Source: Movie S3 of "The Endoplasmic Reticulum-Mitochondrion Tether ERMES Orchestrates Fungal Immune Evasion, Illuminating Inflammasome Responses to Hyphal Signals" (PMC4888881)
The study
The authors use live-cell imaging to follow inflammasome activation and death of individual macrophages infected with the yeast Candida albicans, comparing a fungal mitochondrial mutant (mmm1) with a control strain, with or without the NLRP3 inhibitor MCC950.

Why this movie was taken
It is the reference condition. Immortalized reporter macrophages are infected with the control strain (mmm1+MMM1, the mutant with the gene restored), about 3 Candida per macrophage, with 10 µM MCC6642, an inactive compound. Cyan is ASC-Cerulean, an inflammasome subunit: spread through the cytoplasm by default, gathered into a single bright speck when the inflammasome is activated. Red is DRAQ7, a DNA dye that cannot cross intact membranes and marks nuclei of dead macrophages. The fungus carries no fluorescent label mentioned in the paper. Z-stacks were taken 8.5 µm apart over 42.5 µm. Single panel, 24 frames; printed clock runs from 1.00 to 24.00 (hours, judging from the 24 h assay), so about 1 h per frame. No scale bar.

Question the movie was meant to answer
Do ASC specks form and do macrophages die during infection with the control strain, when, and in which cells?

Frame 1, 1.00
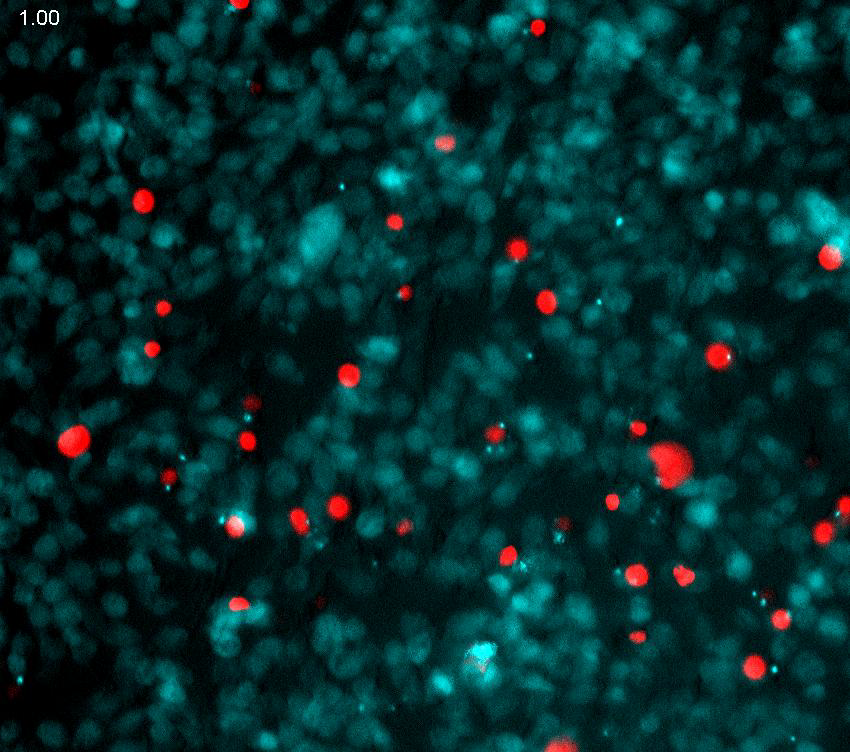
These immortalized macrophages form a crowded layer and carry ASC-Cerulean, the adaptor that links an inflammasome sensor to caspase-1. In a resting macrophage ASC is dissolved through the cell. From other work, engulfed Candida switches to hyphae, which can stress or damage the host cell and trigger NLRP3. ASC then polymerizes into one speck, caspase-1 matures IL-1β and cleaves gasdermin D, and the resulting membrane pores can kill the cell by pyroptosis. DRAQ7 enters only once the membrane fails, so the movie can show whether a dying macrophage formed a speck first. Because MCC6642 is inactive, NLRP3 should be free to respond. The fungus is unlabelled, so I cannot tell which cells are infected.

At hour 1 most macrophages are intact and unactivated, with diffuse ASC and no DRAQ7. A minority, roughly three dozen, are already dead, with nuclei that are mostly compact and round. Several of these have ASC puncta right beside them, which fits inflammasome-linked death, although some have several small puncta rather than the single classic speck. Other dead nuclei show no obvious speck, and a few specks have no DRAQ7 nearby, possibly cells activated but not yet permeable. These early deaths probably include background loss from plating or priming, so this frame is the baseline.

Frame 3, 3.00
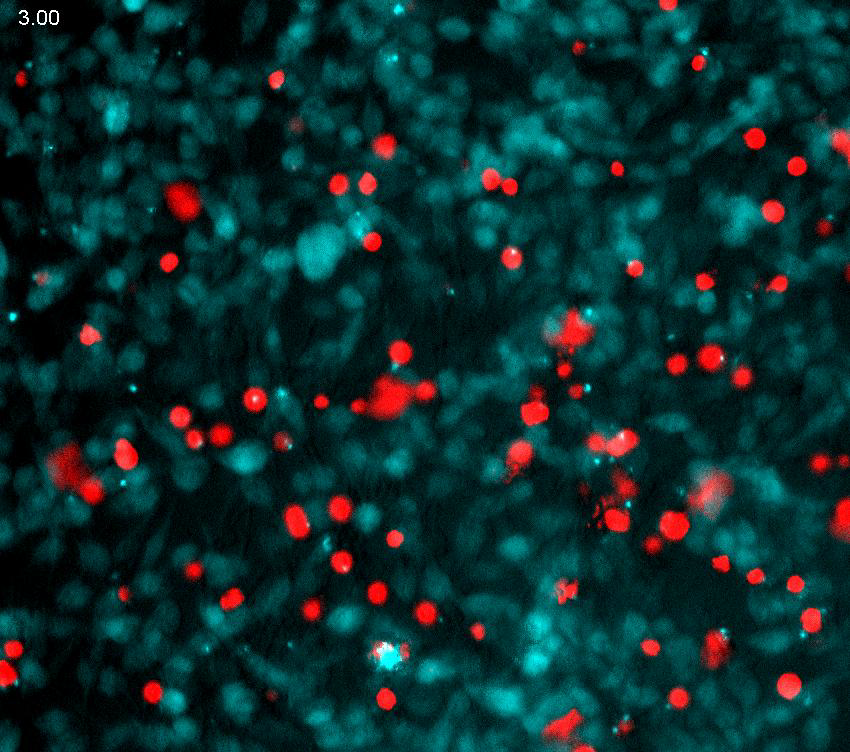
Macrophage death is accelerating: DRAQ7-positive nuclei roughly double in two hours, from about three dozen to around 80, with hour 2 in between. Plating loss alone would be expected to taper off, so an ongoing trigger, probably *Candida* infection, is now likely. New deaths are scattered among intact neighbours rather than spreading from one focus, which fits each cell responding to its own fungal load, though the fungus remains invisible.

Many newly dead nuclei carry an ASC speck on or beside them and have little diffuse ASC around them. The adaptor has probably been gathered into the speck, with the remainder leaking through the failed membrane. This fits pyroptosis, but hourly sampling cannot show which came first in most cells. Dead nuclei without a visible speck leave room for other death routes, or for specks lost or missed between z-planes. Most macrophages, including one unusually large cell, still hold ASC diffuse and exclude DRAQ7.

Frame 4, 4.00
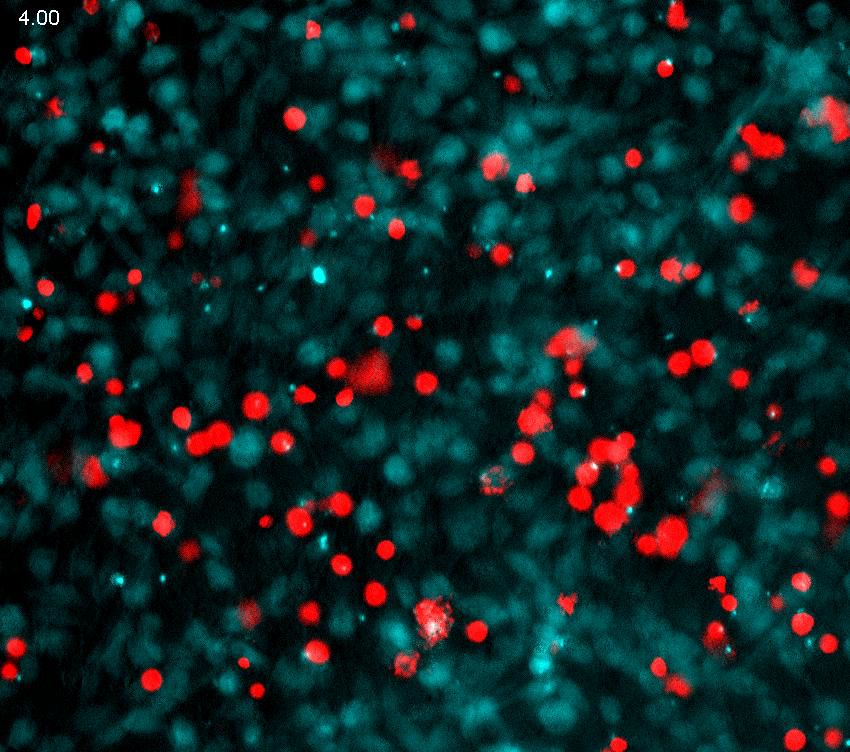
Macrophage death continues, with DRAQ7-positive nuclei rising from about 80 to roughly 100, while most of the layer still excludes the dye and holds ASC diffuse. The most informative cell is the unusually large macrophage. Its broad pool of diffuse ASC is gone, and a single, very bright ASC body sits near the same place with no DRAQ7 beside it. If this is the same cell, it has gathered its adaptor before its membrane became fully permeable, as inflammasome activation predicts, and its large ASC pool would explain the oversized speck.

A smaller macrophage that already had a speck at hour 3, when its nucleus was faintly stained, now has a bright nucleus and keeps its speck. This suggests dye entry progressing after ASC assembly, although a focus shift could contribute.

I would qualify the scattered pattern: one patch now holds a tight ring of dead nuclei. These macrophages may surround a shared, unseen fungal clump, or dead cells may have been drawn together.

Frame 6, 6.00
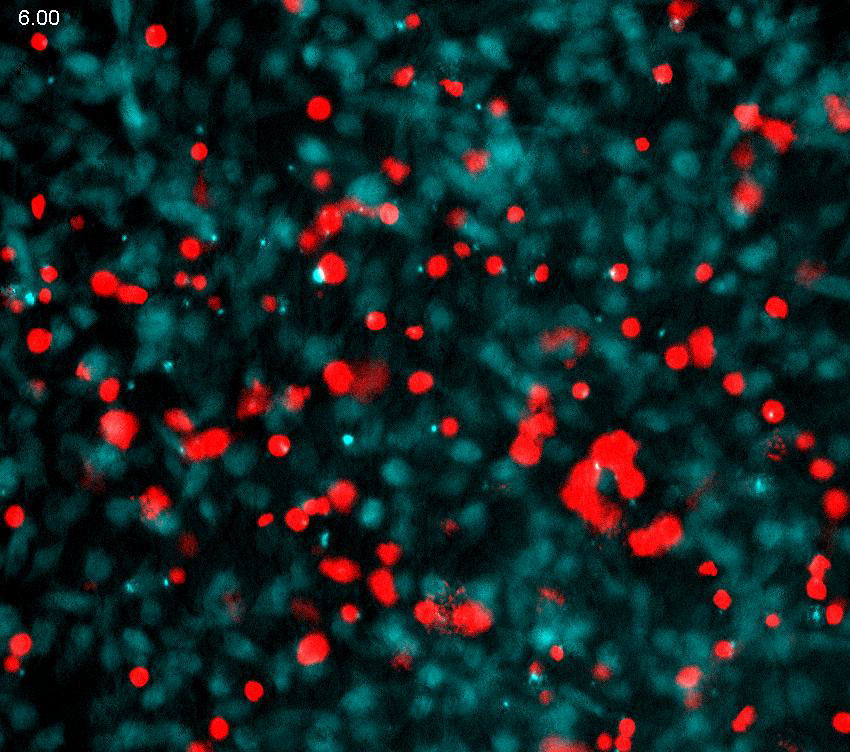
One macrophage now shows the inflammasome sequence in order: ASC assembly, then loss of the membrane barrier. The oversized ASC body that stood without DRAQ7 at hour 4 has a large, strongly stained nucleus beside it by hour 5, and the pair stays together at hour 6. DRAQ7 therefore entered within about an hour of that frame, as expected if caspase-1 opened gasdermin D pores, although neither protein is visible. A smaller macrophage probably repeats this: a speck free of dye at hour 5 has a stained nucleus next to it at hour 6. Another bright speck, with no stained nucleus beside it, may mark a cell still in that gap.

Death continues across the layer, but the number of stained nuclei rises only modestly. The ring of dead macrophages has thickened and partly merged, as more cells died there or dead cells were packed together. A hidden fungal clump remains a guess. Many intact macrophages still keep ASC diffuse.

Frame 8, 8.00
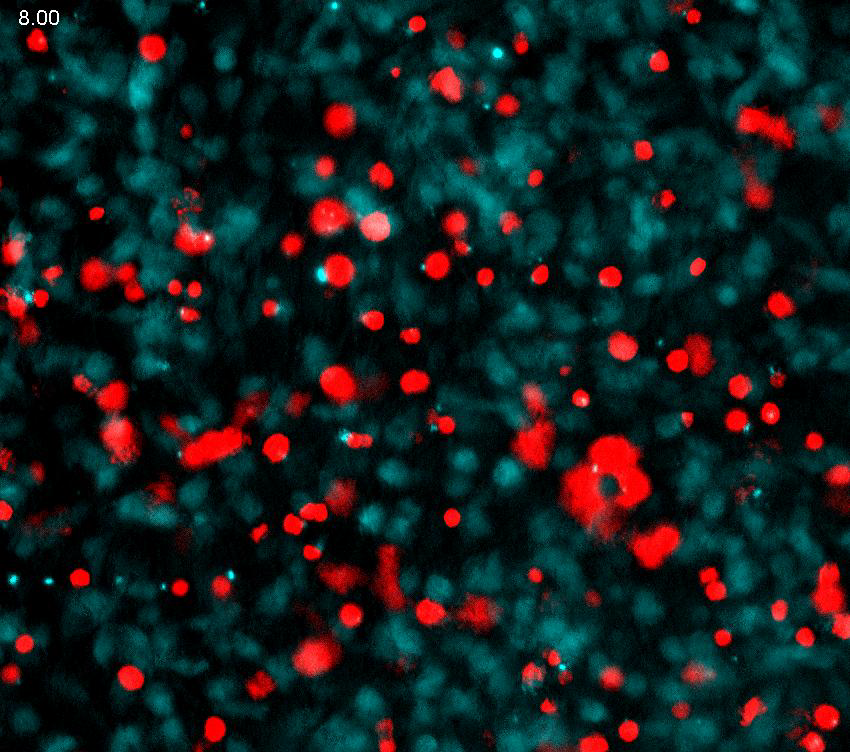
Macrophages are still activating and dying one at a time, and the delay between ASC assembly and membrane failure differs between cells. The bright speck that stood without a stained nucleus at hour 6 remains dye-free at hour 7, then has a small, lobed DRAQ7-positive nucleus beside it at hour 8. If it belongs to the same cell, that cell stayed impermeable to the dye for more than an hour after its speck appeared. A second speck, near the lower left, appears at hour 7 and has a stained nucleus by hour 8, a shorter gap. Variable gasdermin D pore formation or membrane repair could explain the difference. New dye-free specks near the top suggest that activation continues.

The oversized speck persists beside its dead nucleus, as a stable ASC polymer would. The stained-nucleus total rises little because some older nuclei fade or leave focus, so it underestimates cumulative death. The ring does not clearly expand, and many intact macrophages retain diffuse ASC.

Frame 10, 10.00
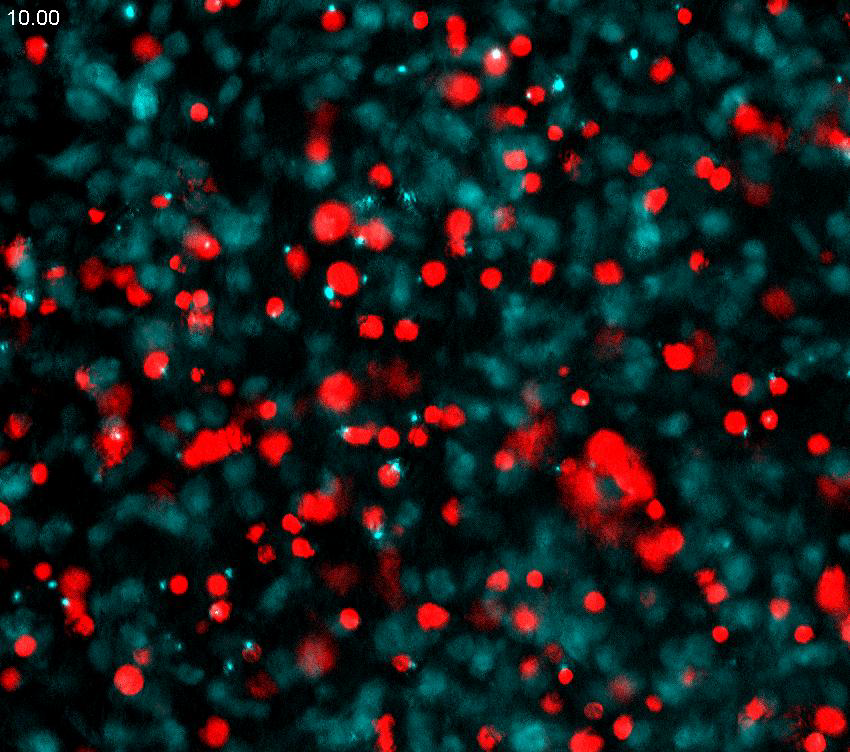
Macrophages now assemble a sudden crop of inflammasomes and die faster: between hours 9 and 10 roughly 20 new lasting ASC specks appear, where the preceding hours each added only a handful, and about four times as many nuclei become newly DRAQ7-positive as in the hour before. About a third of those new dead nuclei have a speck beside them, more than chance overlap would give, so much of this burst fits pyroptosis. It is scattered over the layer rather than spreading from one place, and nuclei look about as sharp as before, so a focus change is an unlikely explanation. A shared rise in fungal stress could synchronize the cells, but the fungus is unseen.

One macrophage below the centre probably shows the whole sequence: bright diffuse ASC at hour 8, a dye-free speck at hour 9, then a stained nucleus beside the speck at hour 10. A macrophage on the left also gains a stained nucleus within an hour of a clear speck. The bright upper speck from hour 8 has only faint staining at hour 9 but a strong nucleus at hour 10, reinforcing the variable delay.

Near the oversized speck, a patch of diffuse ASC gives way to jagged puncta, perhaps new assemblies smeared by motion. The dead ring loosens and elongates, suggesting mechanical displacement, perhaps by unseen hyphae. Many neighbours remain intact.

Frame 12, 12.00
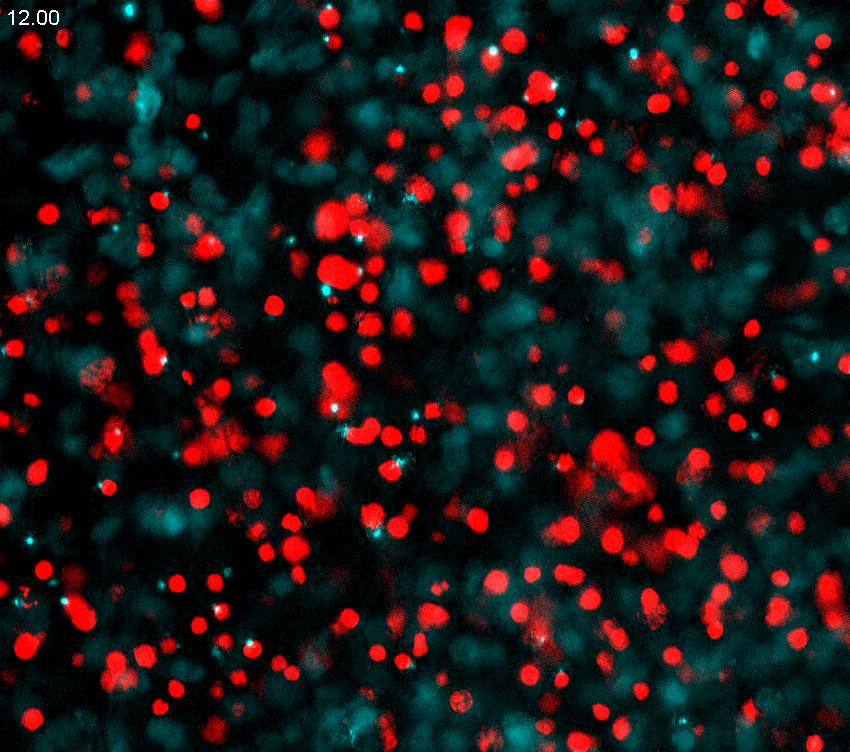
Macrophage death now accelerates across the whole layer, and most new deaths lack an obvious ASC speck. DRAQ7-positive nuclei increase by more than half in two hours, with the larger jump between hours 11 and 12, so the rise at hour 10 looks like the start of a wave rather than a focus shift. Near the loosened dead ring, many separate nuclei stain while diffuse ASC dims nearby, as if soluble adaptor leaks from failing cells without first assembling, although some specks could be missed between hourly frames or z-planes.

In other work, *Candida* kills macrophages in an early pyroptotic phase, then in a later, largely inflammasome-independent phase linked to hyphal growth and glucose depletion. A similar switch is probable here, though neither hyphae nor glucose is visible.

Inflammasome activation continues in a minority: a bright speck appears near the right edge at hour 11 and remains dye-free at hour 12. Several older specks near the top also remain dye-free, marking either intact activated cells or persistent ASC remnants.

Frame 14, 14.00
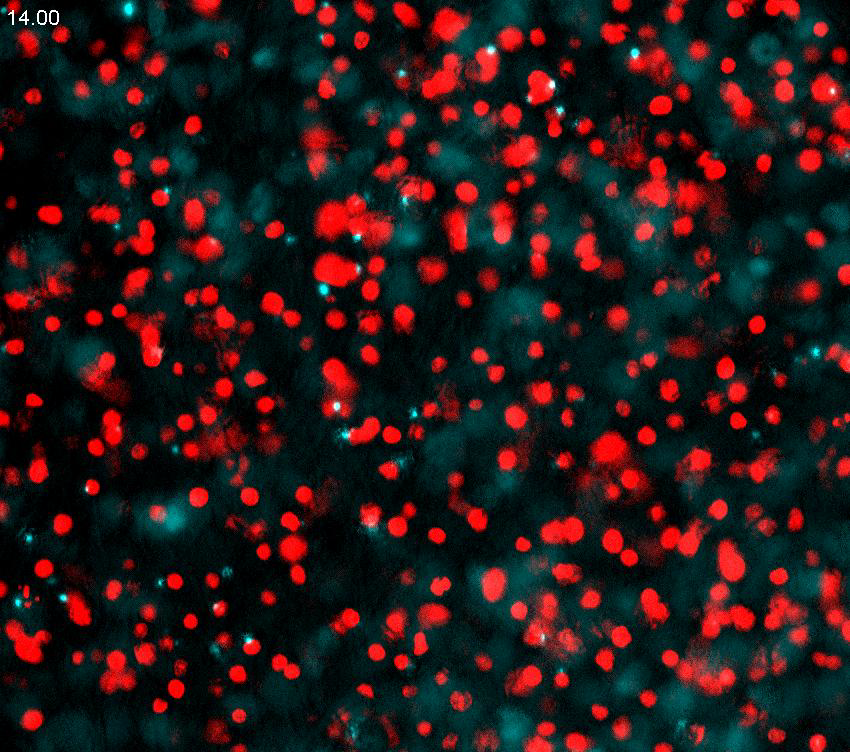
Macrophages keep dying in a wave with few new inflammasome assemblies. DRAQ7-positive nuclei increase again at both hours 13 and 14, filling gaps across the layer, while diffuse ASC thins and almost no new specks appear.

A brightly expressing, elongated macrophage in the upper left shows this best. It holds diffuse ASC through hour 13 and loses nearly all of it by hour 14, leaving only faint puncta and no compact speck. A nucleus at its flank was already faintly stained at hour 12 and brighter at hour 13, and a second nucleus just beyond its lower end stains at hour 14. Which nucleus is its own is unclear: if the first, DRAQ7 entered one to two hours before the protein escaped; if the second, both happened within an hour. Either way, soluble ASC probably escaped through a ruptured membrane. A brief speck between hourly frames is possible, but ASC polymers elsewhere last for hours, so this strengthens the case for speck-independent death. Hyphal damage or glucose depletion remain candidate causes.

Near the right edge, a nucleus about one cell width from the persistent speck stains at hours 13 to 14. It could belong to the speck's cell or to a neighbour. Older specks near the top also stay, so some may be remnants rather than cells about to die. A few specks on dead nuclei dim or smear, through dispersal or focus shift.

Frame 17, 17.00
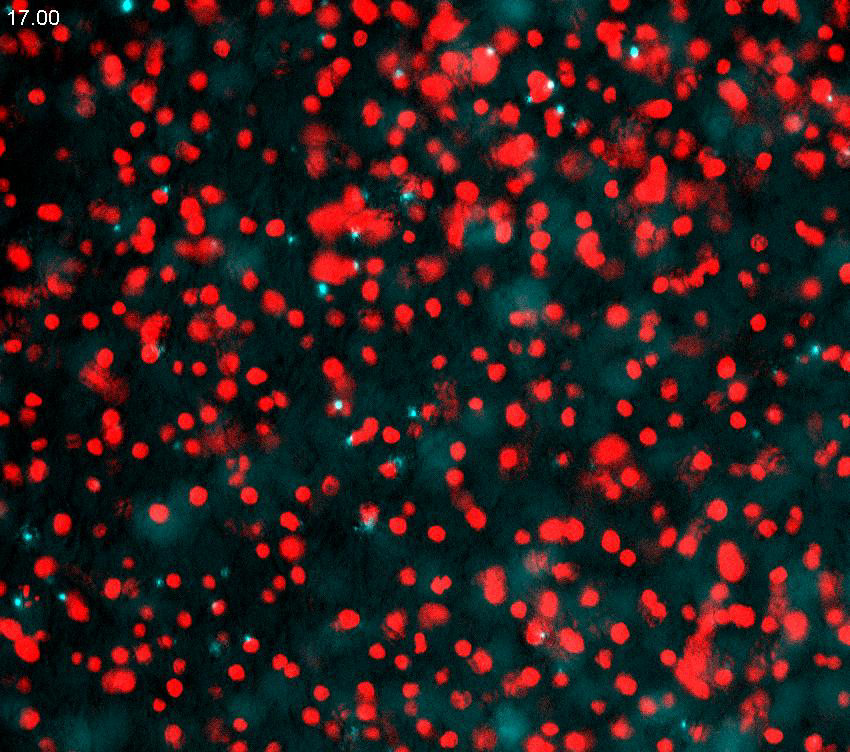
The macrophage layer is nearing exhaustion: cells keep dying without assembling new inflammasomes, and the pace slows by hour 17 as fewer intact cells remain. Most new DRAQ7-positive nuclei appear by hour 16, notably in the upper left, where diffuse ASC patches fade as nuclei stain among them and leave no obvious new specks. This strengthens the case for speck-independent lysis, although brief specks could be missed.

On the lower left, a nucleus that was faintly stained by hour 12 and clearly by hour 13 keeps brightening beside a bright pool of diffuse ASC. The pool dims only slightly through hour 16, then falls by almost half by hour 17 without leaving a speck. That abrupt loss fits membrane rupture. If nucleus and pool belong to one cell, small DRAQ7 entered hours before the larger ASC protein escaped. The pool lies to one side of the nucleus, however, so it may be an unstained neighbour that has only now ruptured.

Established specks barely change, so bright specks now mostly record earlier activation. Beside the one near the right edge, six hours after it brightened, a small stained lobe now lies close by, perhaps the late-dying nucleus of the speck's cell. Stained masses also merge at lower right, perhaps as dead cells are packed together or release DNA.

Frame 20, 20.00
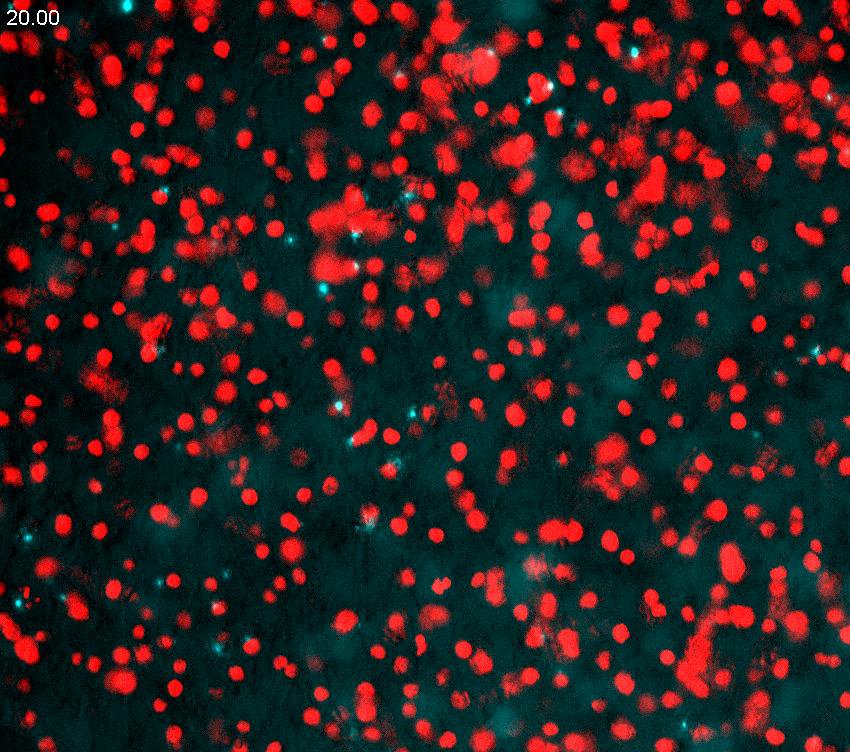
The macrophage layer is close to exhausted. Only a handful of nuclei become DRAQ7-positive over three hours, and the last bright patches of diffuse ASC are emptying without producing clear new specks. In the upper centre, a patch of diffuse ASC between stained nuclei holds through hour 18, dims at hour 19 and is nearly gone by hour 20, while more staining appears beside and within the gap. A patch to its left also fades as a lobed nucleus stains nearby. Both fit lysis with soluble ASC escaping.

The lower-left ASC pool now looks like a second macrophage. From hour 18 fainter DRAQ7 staining appears exactly where the pool had been, beside the nucleus stained since about hour 13. Its ASC halved by hour 17, just before this staining, so the pair no longer supports a membrane that admits DRAQ7 hours before ASC leaves, although DNA spreading from the older nucleus could also explain the new staining.

Near the right edge, a small stained nucleus has become separate and lies almost against the persistent speck, making a late death of the speck's own cell plausible. Most other specks stay in place, as stable polymers would, though a few at lower left and lower centre dim. Meanwhile the gaps between cells brighten in the ASC channel, as if soluble ASC were accumulating outside dead cells, although fluorescence from fungal growth or medium could contribute. The slowdown probably reflects few remaining live cells rather than a weaker fungal threat.

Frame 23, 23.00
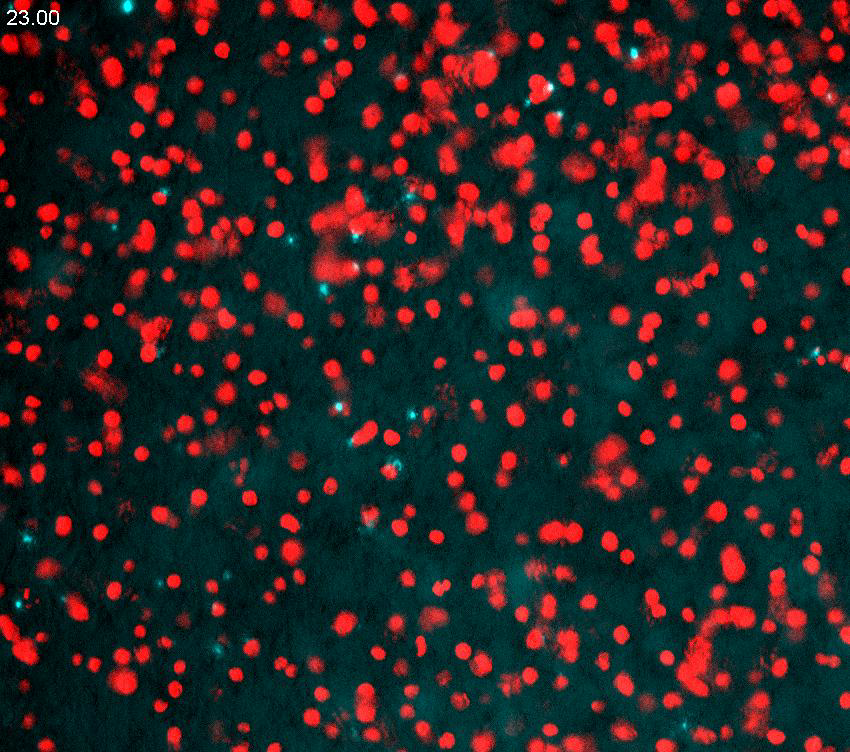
Macrophage death has reached a plateau. From hour 20 to 23 nearly every DRAQ7-positive nucleus is one already present. I see no clear new deaths or lasting ASC specks, and a few nuclei dim, perhaps as DNA degrades or focus shifts. Nuclei and specks also hold their positions, as expected of a layer with little live-cell movement. Few intact macrophages are probably left to die, but no live-cell marker shows this directly, and dim survivors cannot be excluded.

The last faint patches of diffuse ASC, at the top edge and lower centre, lose contrast as the haze around them continues to brighten, even in gaps between cells. A haze that rises while cell-shaped patches fade favours released ASC over healthy survivors, with fungal or medium fluorescence as an alternative.

Many established specks, including the oversized one and the one near the right edge, outlast their cells' activity, as stable polymers would. In other work, released specks can be taken up by neighbouring phagocytes and spread inflammation. Here few live neighbours seem to remain, and I see no such transfer.

